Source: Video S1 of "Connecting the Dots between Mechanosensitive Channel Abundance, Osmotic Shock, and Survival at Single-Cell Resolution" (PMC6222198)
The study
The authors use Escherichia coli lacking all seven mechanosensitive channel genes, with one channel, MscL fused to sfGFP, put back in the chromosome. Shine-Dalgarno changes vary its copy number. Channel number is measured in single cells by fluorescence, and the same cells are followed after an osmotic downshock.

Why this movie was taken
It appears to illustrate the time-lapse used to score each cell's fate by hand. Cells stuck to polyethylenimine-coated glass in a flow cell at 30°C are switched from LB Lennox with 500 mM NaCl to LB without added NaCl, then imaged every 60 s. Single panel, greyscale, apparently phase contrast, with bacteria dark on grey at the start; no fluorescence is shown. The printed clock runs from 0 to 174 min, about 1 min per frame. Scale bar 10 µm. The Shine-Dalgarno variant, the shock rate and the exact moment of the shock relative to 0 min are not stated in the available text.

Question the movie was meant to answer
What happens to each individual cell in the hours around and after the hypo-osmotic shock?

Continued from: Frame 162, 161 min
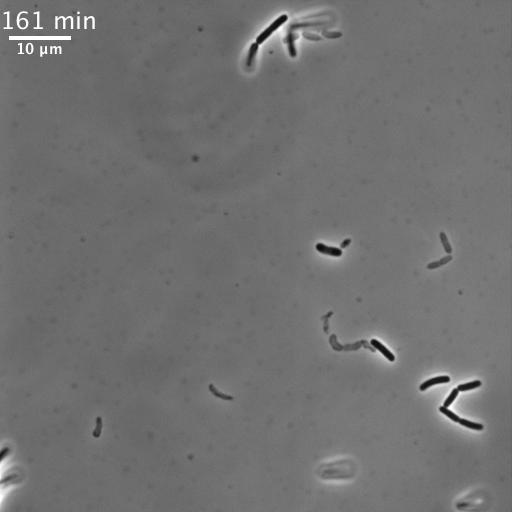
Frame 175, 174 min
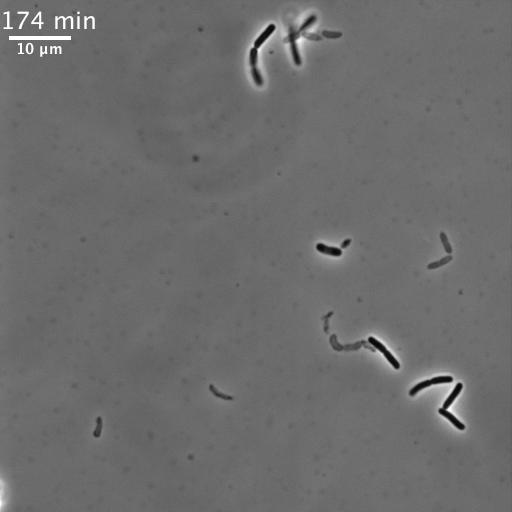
The surviving lineages are still cycling at the end of the movie. The curved lineage loses the waisted cell's outer daughter by 162 min and the lowest cell's outer half by 165 min, which confirms that the notch at 161 min was a division site. The halves left behind regrow from about 3.5 to nearly 5 µm. This lineage's upper cell and the middle chain's end cell, which both shed daughters at 153 min, reach about 7 µm and constrict near mid-length, roughly 21 min into a new cycle.

The upper chain's long cell loses its outer half between 167 and 168 min, while the free-end cell settles flat, lengthens to about 6 µm and constricts. In the tangle, the lifted body becomes a shorter, sharper rod by 172 min, probably through daughter loss or tilting. At the far left edge, a chain of dense, constricting cells swings into view at 172–173 min and is out of view at 174 min, so another dividing group lies just outside the field.

The central pair's dark cell never divides and has shrunk to about 4.1 µm with weaker contrast, so it may no longer be viable, and the pale cells never regrow. By division, survival is confined to a few lineages; without fluorescence, their MscL number remains unknown.

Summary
In high salt, *E. coli* retains potassium and compatible solutes. Removing the salt drives water in, and the rising membrane tension opens MscL, which vents solutes before the envelope fails. Here MscL-sfGFP is the only mechanosensitive channel, but its gating and copy number are not visible.

All the cells, about 16, begin phase-dark. Fates split within the first 22 min: one cell extrudes a side bleb at 2–7 min and pales, another becomes a ghost between 14 and 15 min, and others fade gradually, probably by leaking through damaged envelopes. Three founders instead grow and divide: the curved cell by 26 min, the middle chain's end cell after bending at 40–44 min, and the upper chain's leftmost cell by about 60 min. Where measured over successive minutes, their descendants double in length in roughly 22–29 min, and the best-followed shed a daughter about every 23–32 min through the end, so turgor, wall synthesis and septation must work. Flow carries off many daughters. Other cells lose contents late, at 71–72 min and around 95–110 min, and the central pair's dark cell never divides.

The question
The movie answers this partly. It clearly separates proliferating cells from the rest: about three of 16 founders found lineages, one becomes a ghost in a single minute, most of the others pale without regrowth, and one stays fairly dense without dividing. The authors' table scores survival as at least two divisions after the shock, and all three lineages pass that if the shock came at or near the start; the central dark cell would not. A further group divides just outside the left edge and cannot be scored. The 0, 82 and 174 min frames show the outcomes best. The frames at 14–15, 71–72 and 95–110 min show that loss of contents can be early or late.

Viability of non-dividing cells is untested, and shed or defocused daughters cannot be followed. With shock timing and rate unstated and no fluorescence, these fates cannot be tied to a shock response time, to MscL number, or even to the shock alone.

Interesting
Attached sisters diverge: in both chains the founder of the surviving lineage is an end cell beside failing relatives. Unequal MscL number, pole age or wall damage could explain this. The divergence is certain, but the end position may be chance. Lineage tracking with MscL-sfGFP counts before shock would test it.

The central pair's dark cell lengthens from about 4.0 to 4.8–5 µm by 55 min, stops with a shallow waist, then shortens from about 90 min to 4.1 µm at the end while its contrast falls. It may have started a cycle and later lost turgor, or died with contents retained. I am confident of the shortening and unsure of its cause. Propidium iodide, a membrane-potential dye and a second osmotic step would distinguish these.

Contents are lost in one-minute steps and by fading over tens of minutes, sometimes in the same cell: the bent isolated cell steps and then fades, and the cell beside the middle chain's survivor fades and then collapses at 101–104 min. Two distant cells also step down in the same minute, 6–7 min, which could mark a shared trigger. In channel-deficient cells, bursting takes milliseconds and leakage of GFP 10–20 s, and blebs were proposed as a precursor of both (PMC3869158). The slow fading here is far slower, so it may reflect later breakdown or leakage of larger material from cells already dead. I am sure of the kinetics, not the mechanisms. Faster imaging of a cytoplasmic fluorescent protein with propidium iodide, plus unshocked controls, would test this.

